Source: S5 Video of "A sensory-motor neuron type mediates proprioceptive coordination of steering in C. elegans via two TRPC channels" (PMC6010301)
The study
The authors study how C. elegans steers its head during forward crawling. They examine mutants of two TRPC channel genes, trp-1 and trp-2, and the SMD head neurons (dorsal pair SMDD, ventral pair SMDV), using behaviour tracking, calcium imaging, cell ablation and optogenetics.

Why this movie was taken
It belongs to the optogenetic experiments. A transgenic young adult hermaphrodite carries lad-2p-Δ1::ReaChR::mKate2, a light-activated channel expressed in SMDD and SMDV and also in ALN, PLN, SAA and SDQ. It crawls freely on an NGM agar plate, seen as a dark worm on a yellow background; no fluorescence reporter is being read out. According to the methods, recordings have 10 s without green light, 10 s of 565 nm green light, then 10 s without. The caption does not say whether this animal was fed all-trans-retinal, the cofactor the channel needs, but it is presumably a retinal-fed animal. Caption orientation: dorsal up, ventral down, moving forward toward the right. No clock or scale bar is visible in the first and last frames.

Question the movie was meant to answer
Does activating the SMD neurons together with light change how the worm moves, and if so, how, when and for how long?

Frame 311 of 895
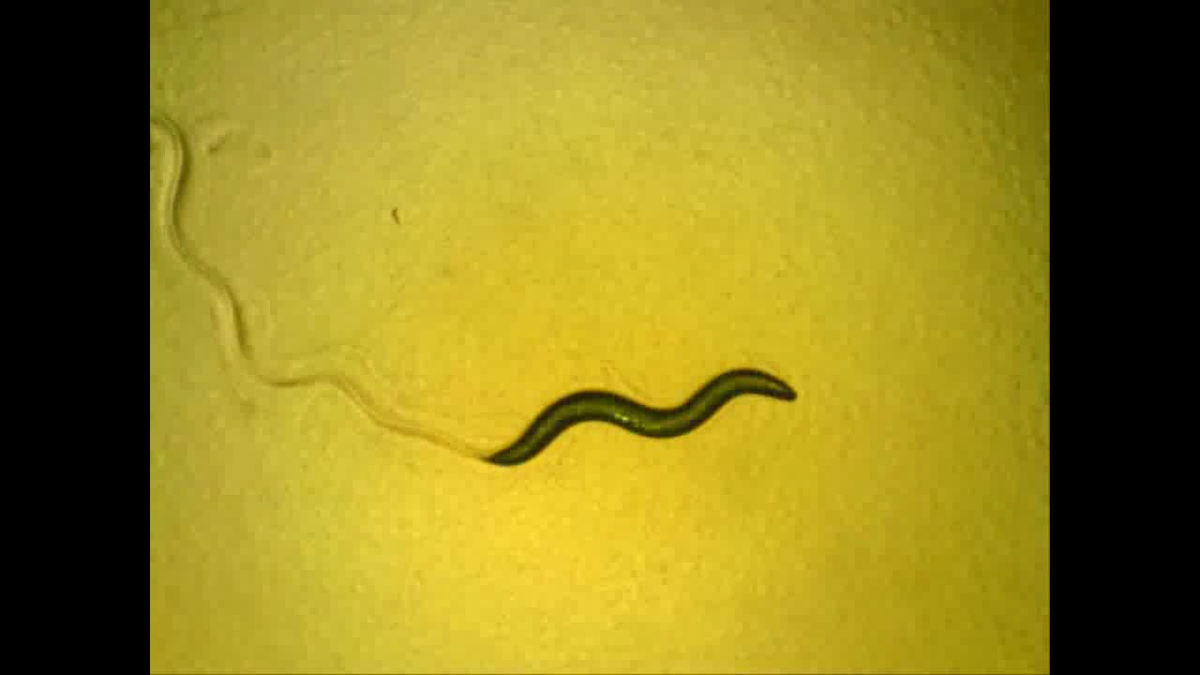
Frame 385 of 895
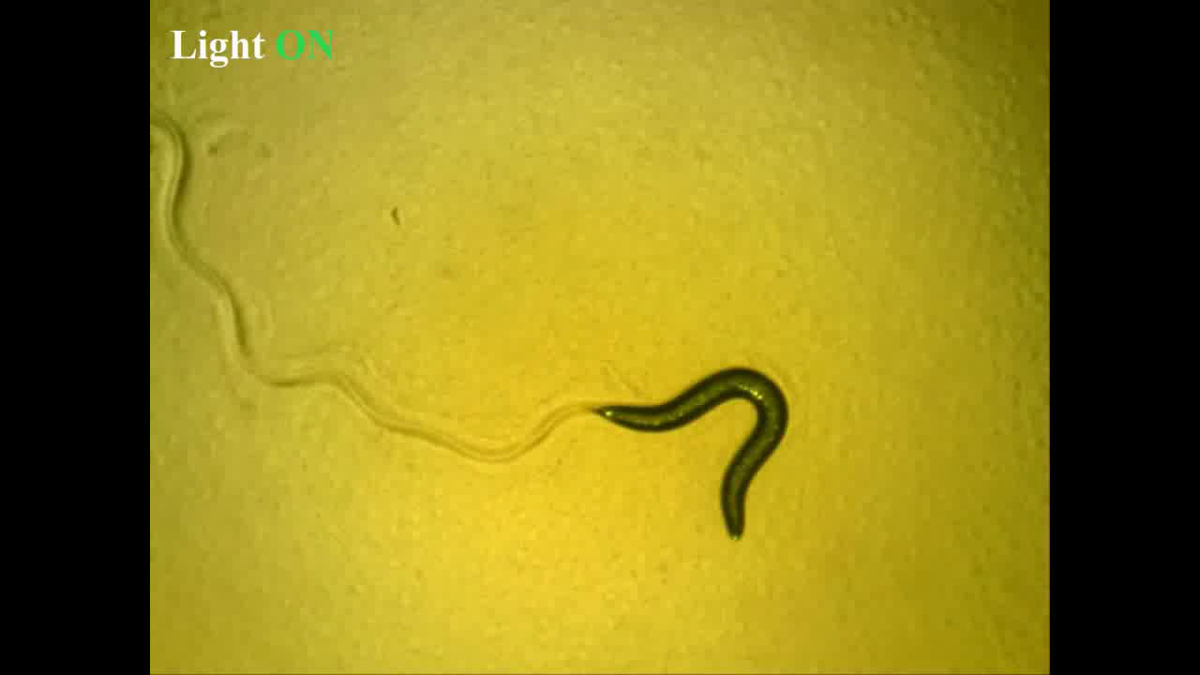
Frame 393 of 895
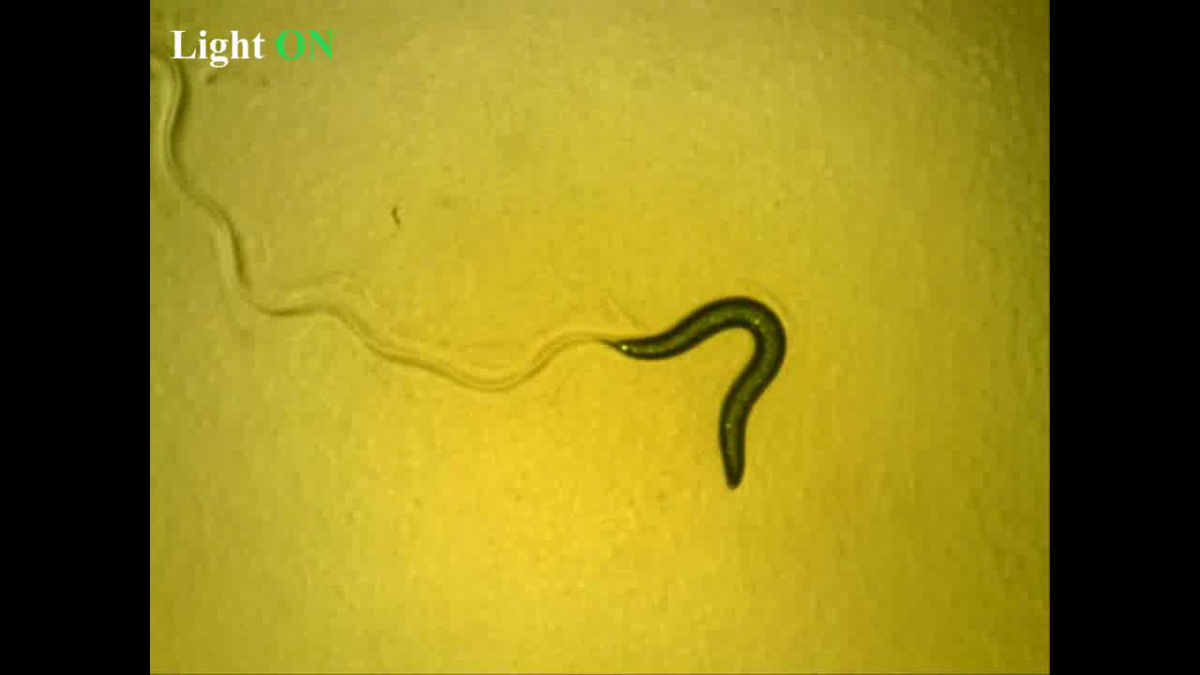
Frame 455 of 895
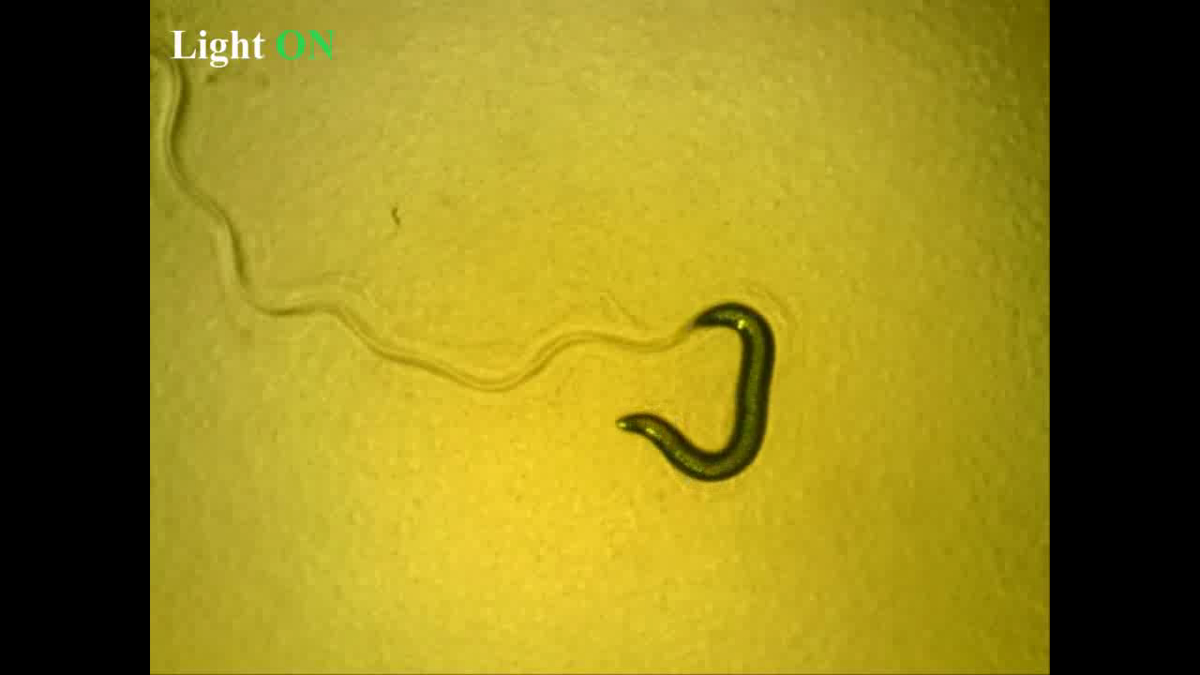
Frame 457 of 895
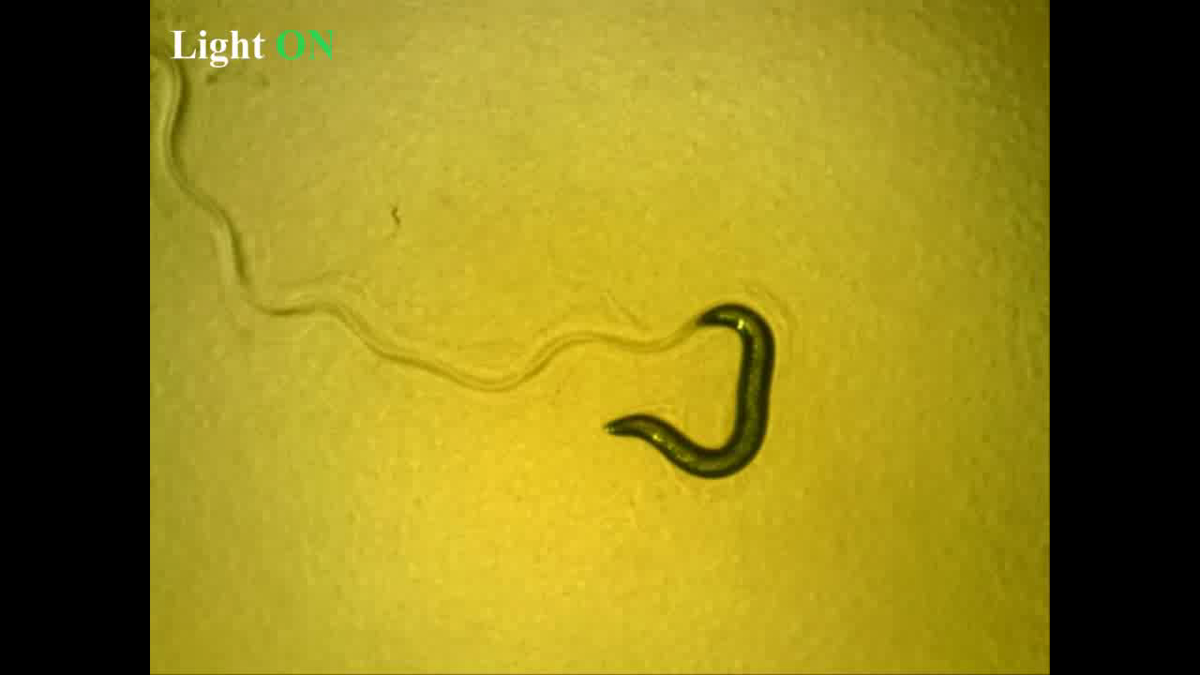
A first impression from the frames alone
Joint drive to opposing SMD pairs gives omega-like ventral turns without any reversal. Seen: under light the head hooks ventrally through about 180 to 190 degrees three times (near 348, 445 and 503) and about 130 degrees once. The worm crawls forward throughout, and the head unbends after each hook. Known: spontaneous omega turns in C. elegans are mostly ventral and usually follow a reversal, and RIV and SMDV have been linked to ventral turning in other work. Inference: balanced drive to SMDD and SMDV should stiffen the head, so the depolarization may instead recruit the built-in ventral turn circuit (SMDV, perhaps RIV) and release the turn module from its usual reversal step. Unequal ReaChR expression, SAA input or a chance turning bout are alternatives.

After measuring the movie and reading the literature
Light-driven head neurons make the worm circle ventrally
When light drives both the dorsal and ventral SMD head neurons (and some others), this one worm makes four deep belly-side head bends and loops almost a full circle without backing up, which is the ventral circling the authors already report and count.

What decides the mechanism is untested: RIV was neither imaged nor removed, SMD was not driven alone, and channel levels in SMDD and SMDV were not compared. This is one animal.

The first reader saw correctly. In the tracked midline, 4 of 4 ventral half-waves under light are deeper than all 5 in the dark. Three reach about 155-190 degrees and the fourth 106-151, depending on smoothing, against 79-105 for the deepest dark ventral bend. The fourth is about as deep as the deepest dark dorsal bend. The worm turns about 342 degrees ventrally, then goes straight. It does not reverse: 77 of 78 steps are forward, the other is -0.13 px, and it advances 1.9 body lengths.

Omega-like goes too far. The bends are half-waves running from head to tail, alternating with smaller dorsal swings, each worth about 85 degrees of heading. In none of the four does the head come within 0.21 body lengths of the rear body.

The paper reports the event. Fig 2G shows this animal; about 90% of 40 retinal-fed transgenics circle ventrally, none dorsally, and controls do not respond. The text says ventral bending starts instantly and ends with the light. Chance is therefore not the cause, though about 10% did not circle.

The reader assumed balanced drive. S11 does not support that: with retinal, muscle signal rises from about 28 to 76 ventrally and 22 to 51 dorsally, n = 23 (bar readings). The difference is modest (2.7- against 2.3-fold) and no test between sides is shown. Ventral-biased output on a continuing rhythm fits the bends without a separate turn circuit; I give it 0.65. Its source is open: S7C pools SMDD and SMDV and shows SAA equally labelled. The authors favour SMDD/SMDV synchrony as in trp-1 trp-2, which needs an asymmetry to set the sign. S10A supports one in the mutant, but several S12 mutant traces show SMDD above SMDV. By eye the mutant bends are shallower.

Recruitment of RIV remains possible. Later work links SMDV and RIV to large ventral turns after reversals, and omega turns can be a curvature pulse on the body wave. Nothing in this movie favours that over plain ventral bias, so 0.10. What is new here is only bend size, timing and the lack of a coil in one animal.

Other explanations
(1) Paper's model: SMDD/SMDV synchrony mimics trp-1 trp-2. For: direction and forward circling match. Against: constant drive is not oscillating synchrony, synchrony alone gives no sign, and the mutant's bends look shallower (by eye). Compatible with the best explanation; 0.5 as a contributor. (2) Ventral turn module (SMDV plus RIV) released from reversal, the reader's idea. For: SMDV and RIV are more active in larger ventral turns; three hooks exceed 150 deg. Against: alternating dorsal swings persist, each hook turns the worm about 85 deg net, no coil (closest approach 0.21 body lengths). 0.10. (3) Co-expressed SAA. For: labelled as strongly as SMD; SAAV activity precedes ventral turns. Against: the paper cites SAA ablation as not affecting forward movement, but that does not test activation. 0.2 as a contributor. (4) Chance bout or green-light response: contradicted by Fig 2G and its controls; below 0.02. (5) Light landing on a ventral swing: may help the first hook, not the next three; below 0.05 for the whole effect.

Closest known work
Nearest: PMC6010301 (source, opened): same animal, same ventral circling during forward movement. Left as new: only the bend angles, forward-progress measurement and coil test in one animal. PMC13246447 (passages opened): SMDV and RIV more active in ventral and larger ventral turns, SAAV predicts turn sign; differs in being post-reversal turns, with silencing rather than joint activation in the passages read. PMC7014571 (passages opened): SMDV active in ventral and SMDD in dorsal post-reversal turns, SMD silencing removes large ones; no joint activation in the passages read. PMC5030097 (passages opened): ventral omega and delta turns as a curvature pulse on the body wave; no SMD drive. PMC4854516 (passages opened): SMD facilitates and RME limits head bending; no ventral circling in the passages read. PMC10617738 (passages opened): SAA/RIV/SMB inhibit reversals during turns; silencing of those cells. PMC546636 could not be opened, so I did not check the classical ablation work.

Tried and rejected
Two tracking runs returned nothing; replaced by a faster tracker. Hidden reversal: rejected after stage correction. Apparent backward jumps near frames 260-280 and 740-780 are stage moves outside the light. Closed omega: rejected by the coil test. First estimate of hook depth lowered after robust smoothing. Speed 0.82 to 2.00 px/frame under light but 1.73 after, and ventral bends about every 71 frames under light against a 174-frame gap before: not claimed, because speed stays high afterwards and n = 1. S1 and S2 not tracked; the comparison of bend depth with the mutant is by eye only.

